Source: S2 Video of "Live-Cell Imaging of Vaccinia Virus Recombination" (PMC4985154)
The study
The authors infect cultured monkey kidney cells (BSC-40) with vaccinia viruses carrying all or parts of an mCherry-cro reporter gene, and use live confocal microscopy to follow virus DNA and ask when recombination between gene fragments can be detected. Vaccinia replicates in the cytoplasm, in sites called factories.

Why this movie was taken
It is a single-virus control for the co-infection experiments. The cells constitutively make EGFP-cro, a fluorescent DNA-binding protein used to track cell and virus DNA. The virus, pE/L-mCherry(t), has an early-late promoter driving a truncated mCherry gene. Left panel: EGFP-cro (labelled GFPcro), inverted greyscale, so darker means more signal. Middle: mCherry channel, also inverted. Right: merge, EGFP-cro green and mCherry red. Spinning-disc confocal, 40x objective, one image every 5 min; printed clock (h:min) runs from 1:10 to 10:00, apparently time after infection. No scale is given for the movie.

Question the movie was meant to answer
How does the EGFP-cro signal change during infection with this virus alone, and is there any signal in the mCherry channel?

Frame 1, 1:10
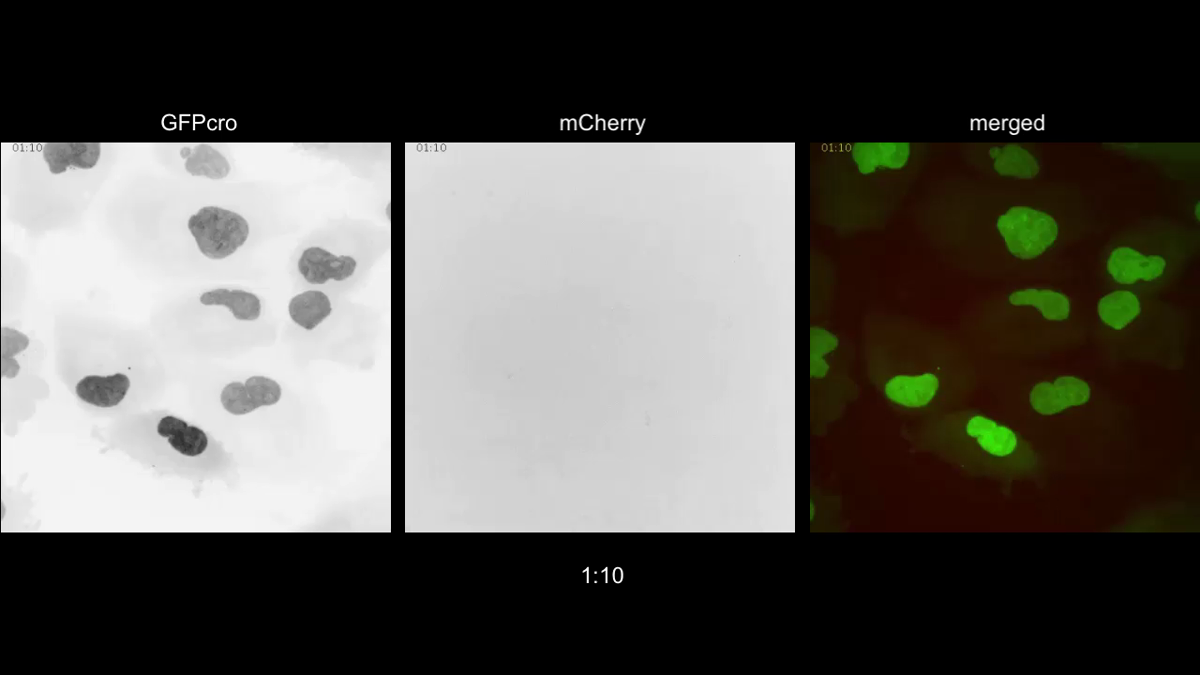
These BSC-40 cells make EGFP-cro, a phage-derived repressor fused to EGFP that binds DNA, so it marks wherever accessible DNA is concentrated. Vaccinia never needs to put its roughly 200 kb genome into the nucleus. From other work, the incoming core transcribes early genes with its own packaged polymerase, then uncoats, and the released genome is copied in the cytoplasm in factories, where intermediate and late genes are later expressed. New factories should therefore draw EGFP-cro onto viral DNA outside the nucleus. The virus's early-late promoter should transcribe its mCherry fragment both before and after replication, but a truncated mCherry should not fluoresce. This control asks whether one fragment alone, without a recombination partner, ever gives signal.

At 1:10 the cells still look as they would before viral DNA replication. EGFP-cro sits in the nuclei, on host chromatin, with paler patches that are probably nucleoli, and only a faint haze fills the cytoplasm. No cell shows a factory; a lone speck beside one nucleus is too small to interpret. Nuclei differ severalfold in darkness, probably reflecting unequal reporter expression. The mCherry channel is featureless, as expected. Infection itself is not yet visible, since single incoming genomes probably bind too little EGFP-cro to detect.

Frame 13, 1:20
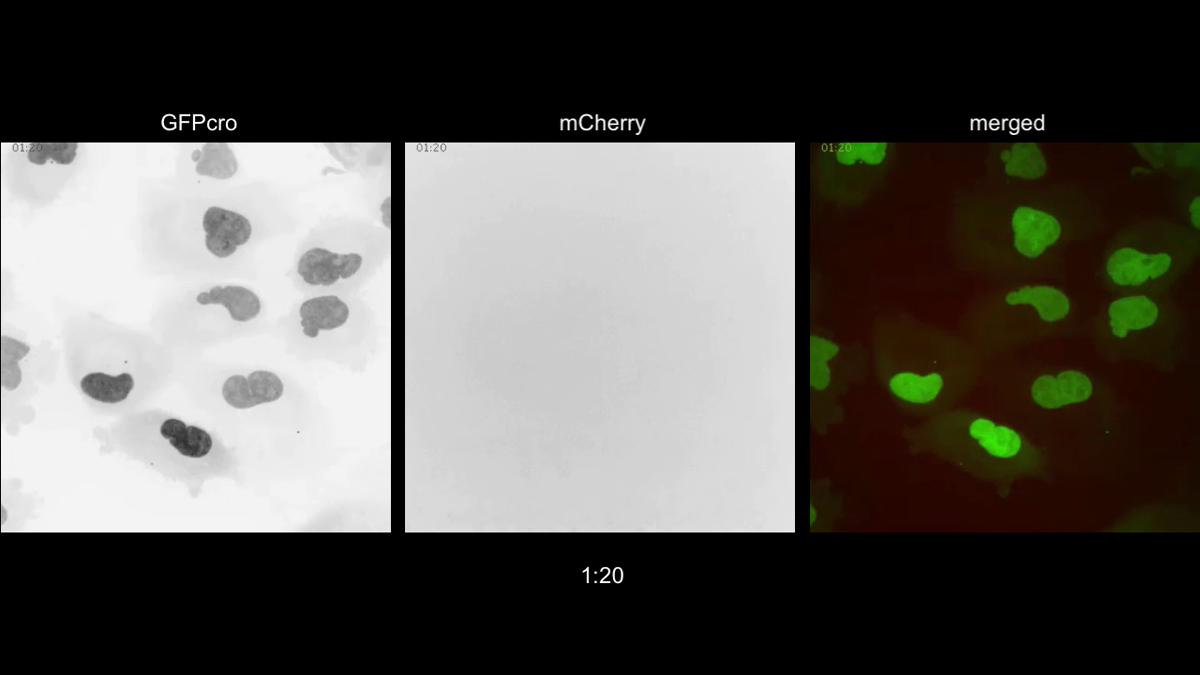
The virus still shows no detectable DNA replication: EGFP-cro stays on host chromatin and no factory has formed in any cytoplasm. mCherry is blank apart from one irregular particle seen only at 1:15, off any nucleus and probably drifting material, consistent with a fragment that cannot fluoresce. The speck beside one nucleus persists but has not grown, so it gives no evidence of a replicating genome.

What does change is cell mechanics. The large rounded nucleus in the upper part of the field becomes smaller in outline and deeply lobed, mostly within the last five minutes, while a neighbour to its lower right is also remodelled. The faint cytoplasm of the upper-left cell draws in. Nuclei probably deform as the cytoskeleton pulls or squeezes them, since their EGFP-cro level changes little. In other work, vaccinia entry and early proteins alter actomyosin contractility and cell motility, so infection could contribute, but ordinary crawling would look similar without an uninfected comparison.

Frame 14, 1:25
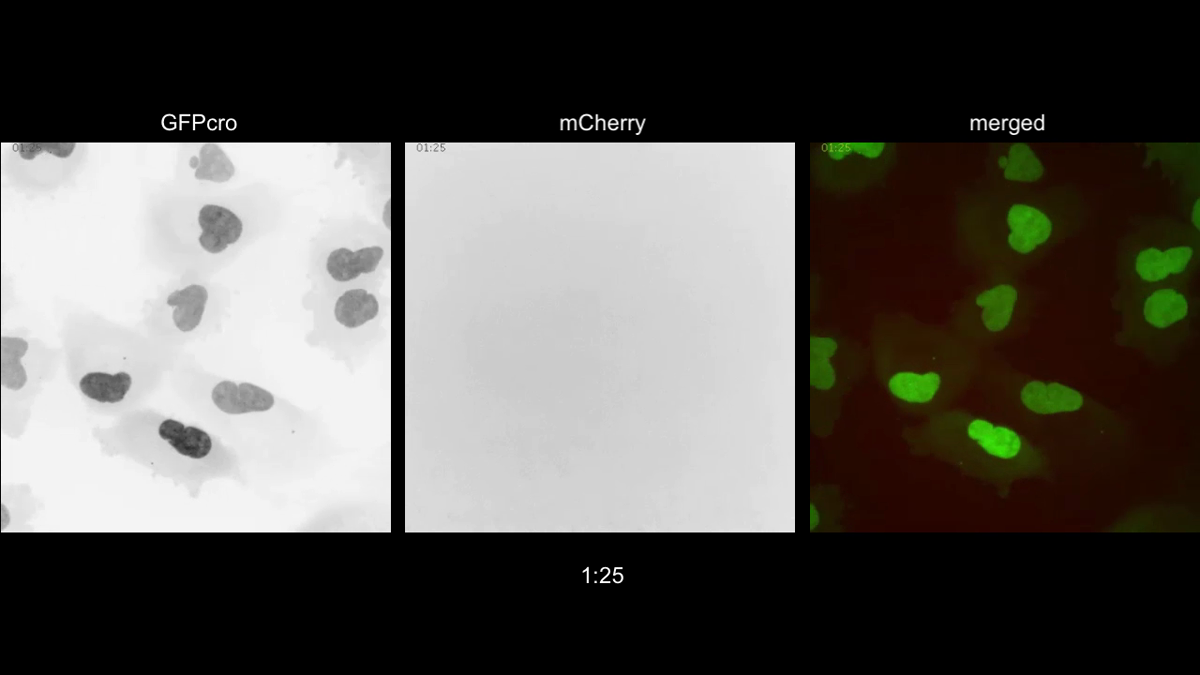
The cells in the middle of the field pull apart, while viral DNA replication remains undetectable. The central cell retracts away from the pair on its right, its nucleus moving about two-thirds of its own length in five minutes as its faint cytoplasm shrinks to a ragged margin. The pair shifts together the opposite way. The two darkest nuclei, lower left, hardly move, so this is not stage drift.

The nuclei also relax: the central one draws in its beaded tail, and the lower one of the pair loses its bud and rounds up. Such rapid recovery suggests the lobes were reversible deformations under cytoskeletal load, not nuclear fragmentation. Probably adhesions or cell contacts gave way and actomyosin tension recoiled the cells, which fits this abrupt jump better than the steady crawling suggested earlier. Early infection could contribute, but nothing here shows it.

EGFP-cro stays on host chromatin with no cytoplasmic factory, and mCherry is still blank.

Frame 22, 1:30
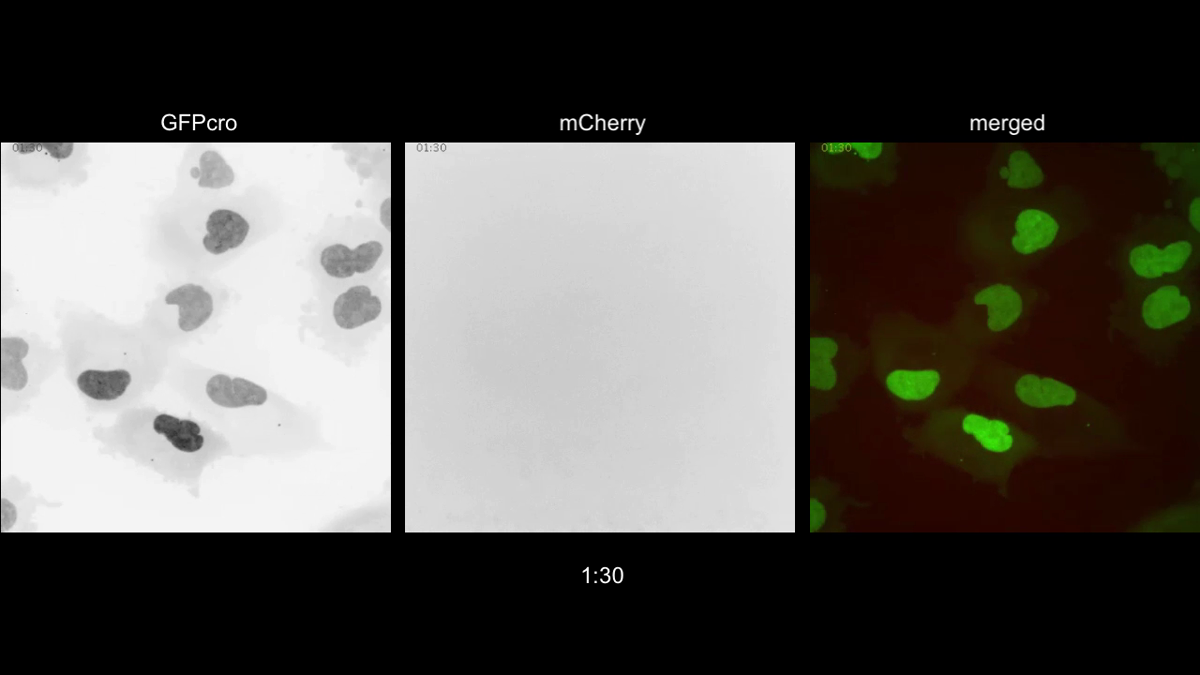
The abrupt recoil has ended, and the cells now adjust nuclear shape largely in place, with viral DNA replication still undetectable. The central nucleus barely travels, but it broadens and keeps a deep notch on one side. The lower nucleus of the right-hand pair also widens and gains an indentation, the left dark nucleus smooths into a bean shape, and the darkest nucleus becomes more deeply notched. Because these neighbours change in different ways, local cytoskeletal forces probably act on each nucleus. The broadening nuclei may be flattening as their cells respread, although rotation or a focus shift could also enlarge their outlines.

The pair's thin cytoplasm remains ragged, with faint patches at its edge. These may be protrusions, blebs or retracting remnants, so they are not specific evidence of infection.

EGFP-cro remains on host chromatin. The few cytoplasmic specks have not grown into factories, and mCherry is still blank.

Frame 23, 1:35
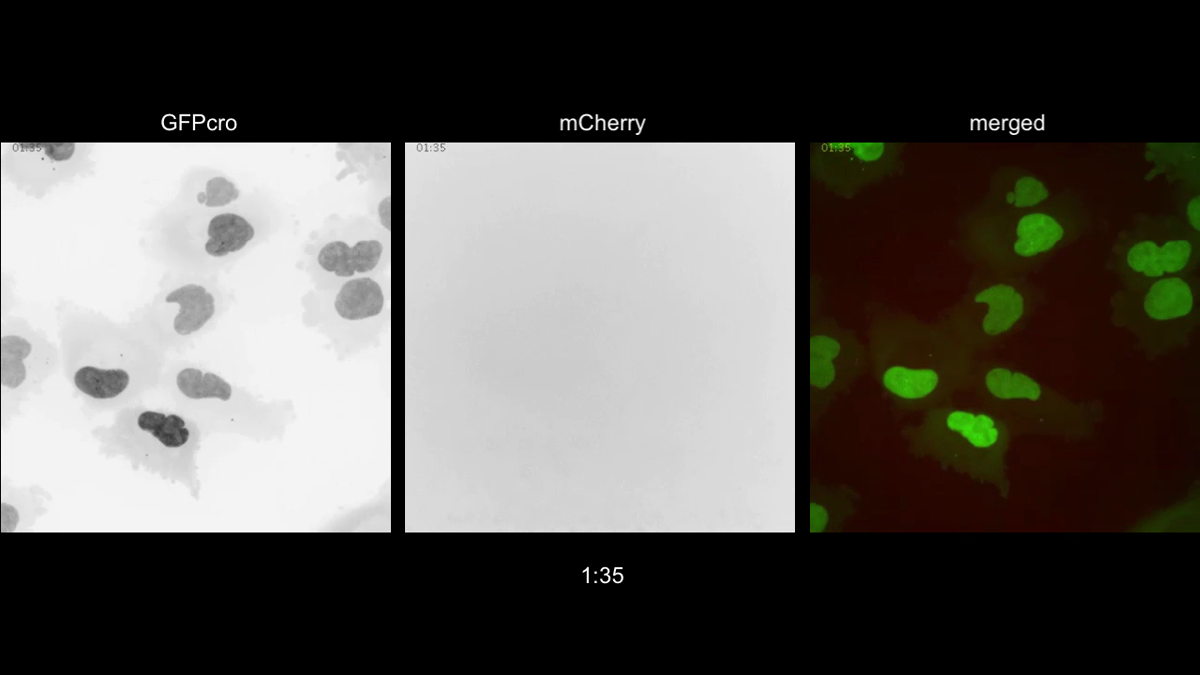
Another cell now recoils, so the detachment I described as over at 1:30 had stopped only in the central cell. The cell with the long, grooved nucleus, right of the two darkest nuclei, pulls in its tapering extension to a blunt, ragged edge, and its nucleus jumps about half its length toward the neighbours on its left. A cytoplasmic speck travels the same way, so the cell's contents move together. Probably the extension's adhesions released and actomyosin tension drew the cell body in. The darkest nucleus shifts less, in the same direction.

Nuclear shape stays reversible: the lower nucleus of the right-hand pair loses its indentation and rounds up, while its partner gains a small bud and the central nucleus's notch persists. In other work, the vaccinia protein F11 drives cell contraction from about 2 hours after infection (PMC5425256), so infection may contribute, but these retractions come slightly early and handling or ordinary motility could explain them too.

EGFP-cro remains nuclear, without factories, so viral DNA replication is still undetectable, and mCherry stays blank.

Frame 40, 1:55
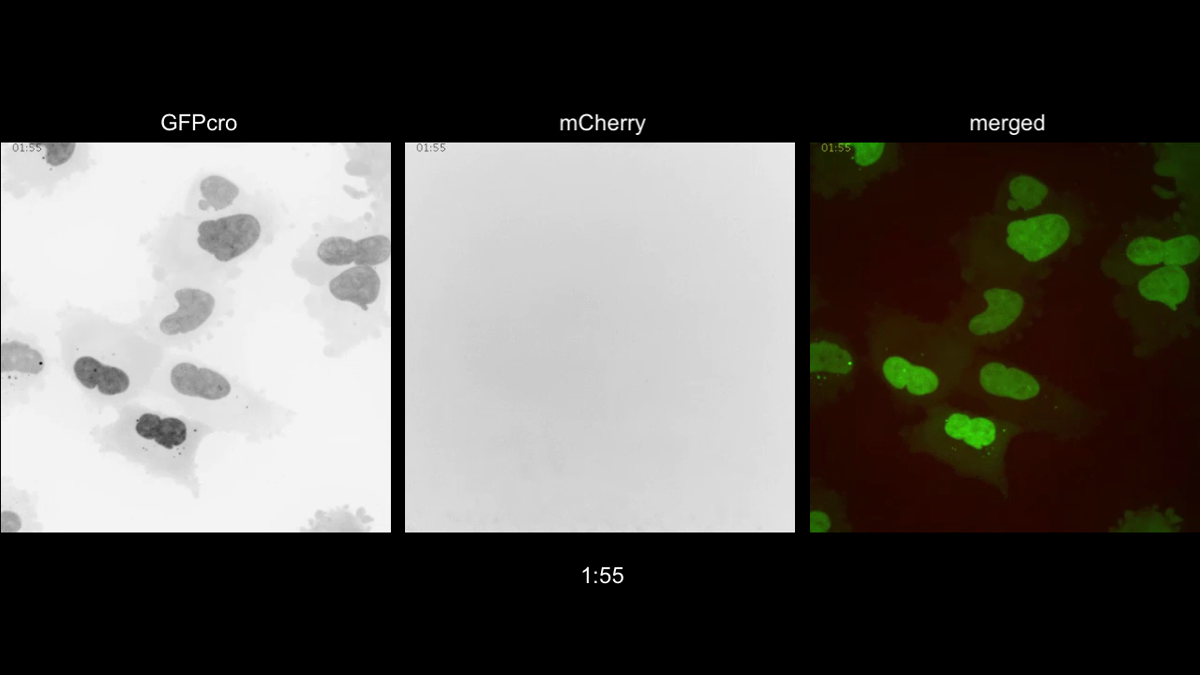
The first plausible sign of viral DNA appears: several cells gain small EGFP-cro points in the cytoplasm, outside the nucleus. They build up over 20 minutes and are clearest at 1:55, with several around the darkest nucleus, a few beside the long-nucleus cell, and a dark one next to the left-edge nucleus. Earlier specks were too few to interpret, but this rise in several cells fits uncoated genomes or the first small replication sites gathering EGFP-cro. Reporter aggregates or vesicles remain possible, so growth into factories is the test. The nuclei keep most of their EGFP-cro, as expected while viral DNA is scarce beside host chromatin.

Contractile remodelling continues. The lower nucleus of the right-hand pair becomes angular and presses against its partner, the left dark nucleus gains a waist, and the lower-right cell replaces its smooth border with a lobed one, probably as it retracts.

mCherry stays blank, so the truncated gene still gives no detectable fluorescence, although this early it is a weak test.

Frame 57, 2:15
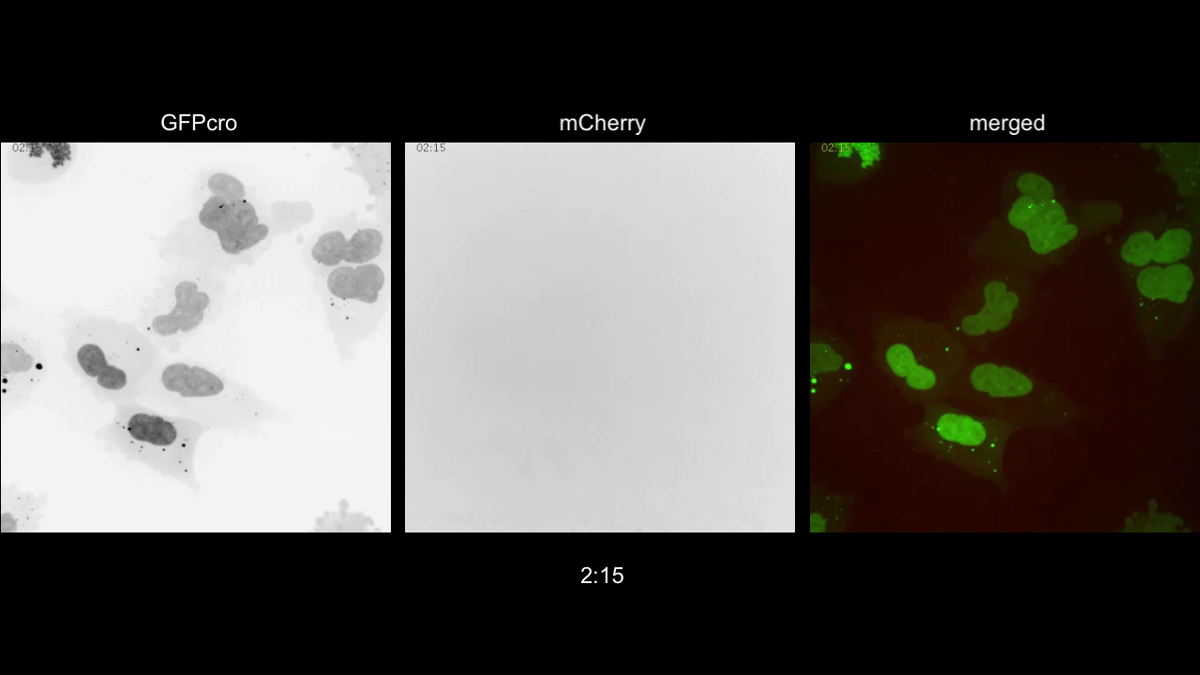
Viral DNA replication now looks underway: the cytoplasmic EGFP-cro points pass the growth test I set at 1:55. In the left-edge cell, the point beside the nucleus enlarges steadily into a dense, round focus, and two more mature below it. Smaller foci darken around the two darkest nuclei and near the central one. Others arise by 2:05 at the edge of the pale nucleus above the large upper one, and overlie the large nucleus as the two come to overlap, so they may belong to the pale neighbour. In other work, each factory derives from a single infecting particle (PMC6964908), so separate foci probably mark separate genomes being copied, each creating more EGFP-cro binding sites. The unequal sizes suggest staggered starts. The left-edge nucleus pales, perhaps as reporter shifts to viral DNA, though movement or focus could contribute.

In the upper-left corner, a nucleus abruptly resolves into dense clumps within a rounded cell between 2:10 and 2:15. This probably reflects chromosome condensation at mitotic entry, although death-related condensation is possible. The large upper nucleus becomes deeply lobed again.

mCherry stays blank despite growing foci, apart from single-time-point specks at 2:00 and 2:10 that lie on no focus. This is consistent with a non-fluorescent fragment, though still early for maturation.

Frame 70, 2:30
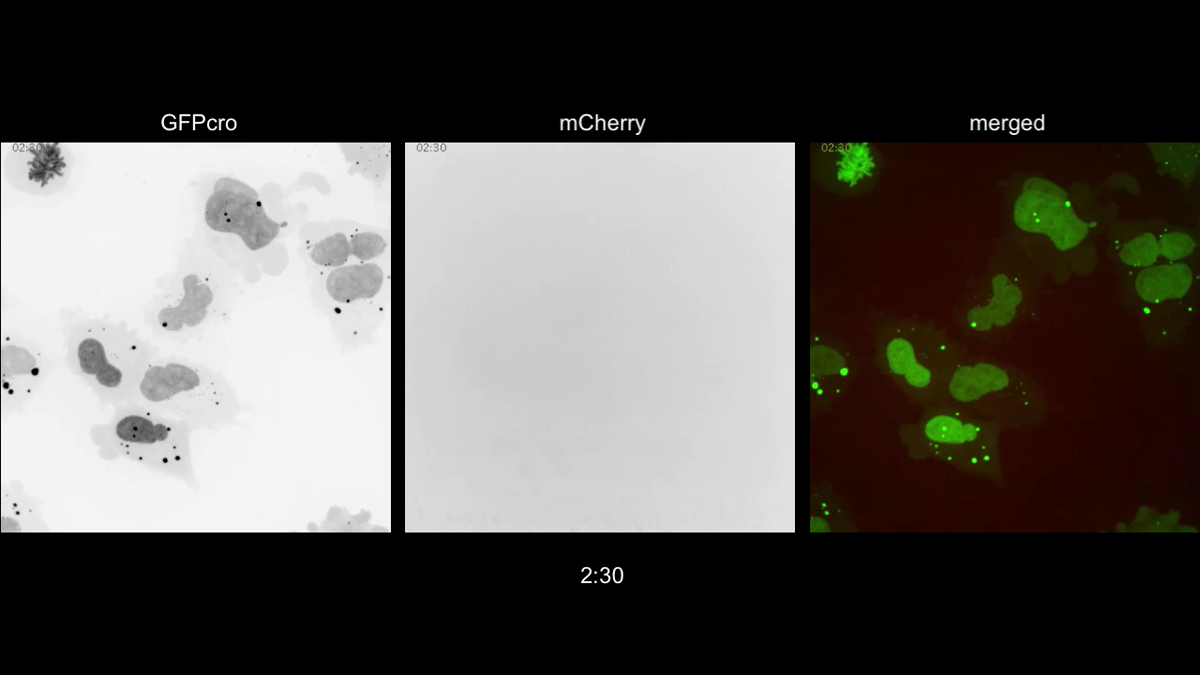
Viral DNA replication spreads and accelerates. Existing EGFP-cro foci thicken at each step, and the right-hand pair and lower-left corner cell now carry clear foci too. The left-edge cell still leads, while the long-nucleus cell has only fine points, so start times probably differ between genomes and cells. The foci stay compact and mostly separate, as young factories would. Those over the large upper nucleus may belong to the pale neighbour that overlaps it, and those over the darkest nucleus probably lie in cytoplasm above, below or folded into it. Most nuclei keep their EGFP-cro, so viral DNA has not yet drained the reporter noticeably.

The upper-left cell's clumps open into a radial rosette of chromosome arms, supporting mitosis, probably prometaphase, over death.

Contractility continues: the large upper cell's margin gains rounded, bleb-like lobes as its nucleus smooths. Between 2:25 and 2:30 the long-nucleus cell recoils and the darkest nucleus pinches out a bud. In other work, the viral protein F11 is required for contraction and blebbing from about this stage (PMC5425256), which fits.

mCherry shows no lasting signal, only a single speck at 2:20 on no focus.

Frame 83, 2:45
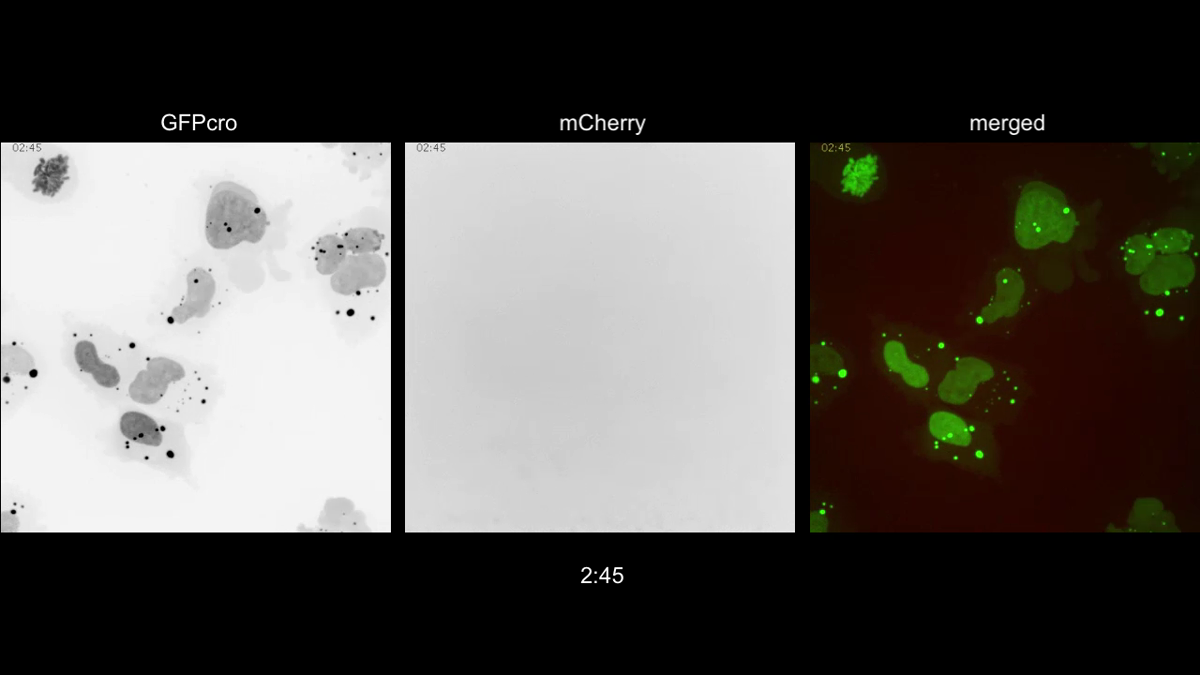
Viral DNA replication is now starting at many more sites while the older factories keep enlarging. The long-nucleus cell, which had only fine points, gains a scatter of distinct EGFP-cro foci on the side away from the left dark nucleus. The upper part of the right-hand group goes from a few points to a dense cluster by 2:45. This supports staggered starts, probably as further genomes uncoat. In the darkest-nucleus cell, two neighbouring foci give way to one larger focus by 2:35. They may have fused, which would bring separately copied genomes together, but overlap or movement out of focus is possible.

The upper-left cell is still in mitosis: its radial chromosome arms gather into a tighter mass without separating, probably late prometaphase. No cytoplasmic focus is evident there.

The darkest nucleus reabsorbs its bud and the large upper nucleus rounds up, again reversible deformation. Interphase nuclei retain EGFP-cro, and mCherry remains blank despite abundant viral templates.

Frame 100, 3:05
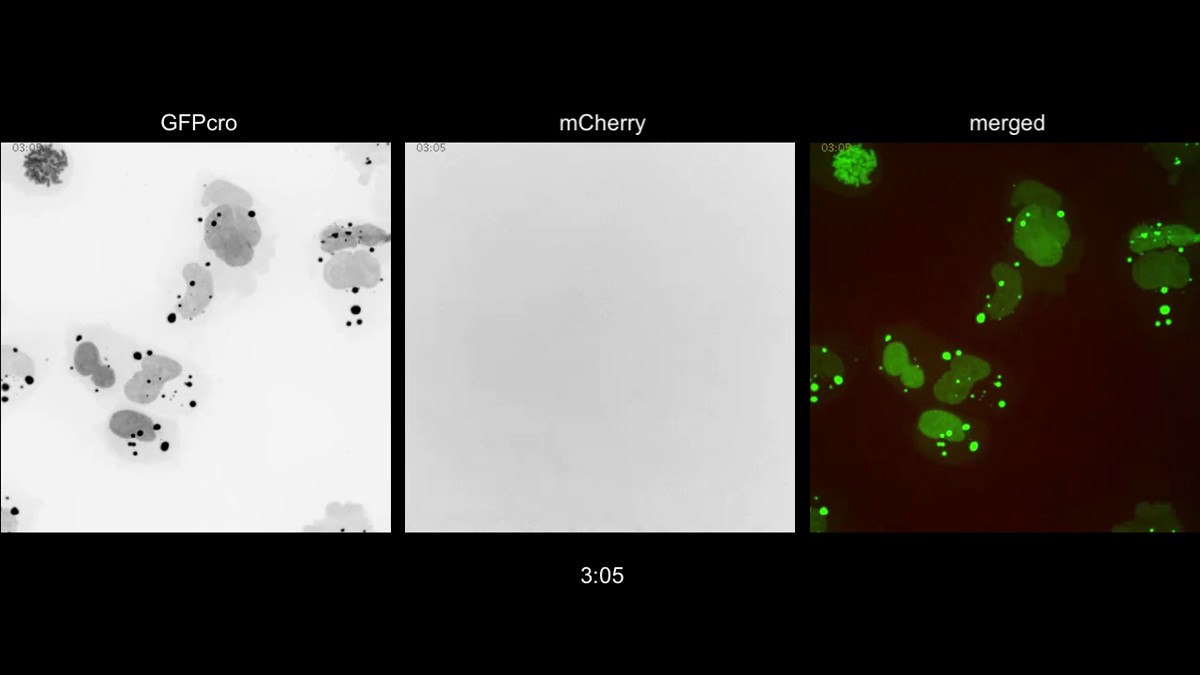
Viral DNA replication continues mainly by enlarging established factories. EGFP-cro foci thicken beside the central nucleus, beneath the right-hand group and in the left-edge cell, as growing amounts of viral DNA bind reporter. In the long-nucleus cell, the fine scatter gives way to fewer, larger foci, probably through growth and clustering, perhaps with some fusion. Two foci above the left dark nucleus at 3:00 join into one larger, still lobed focus at 3:05, another possible fusion. However, two over the large upper nucleus seem to merge at 2:50 and are separate again at 2:55, so contact or overlap can mimic fusion.

The upper-left chromosomes loosen rather than tighten further; one arm swings out and they respread into a rosette. In a flat image, a rosette can be unaligned prometaphase chromosomes or an aligned plate seen end-on, so alignment cannot be judged. About 50 minutes without separation hints at mitotic delay, though nothing shows infection caused it.

The large upper nucleus folds into deep lobes and the left dark nucleus tightens its waist, consistent with continuing contractile stress. mCherry remains blank.

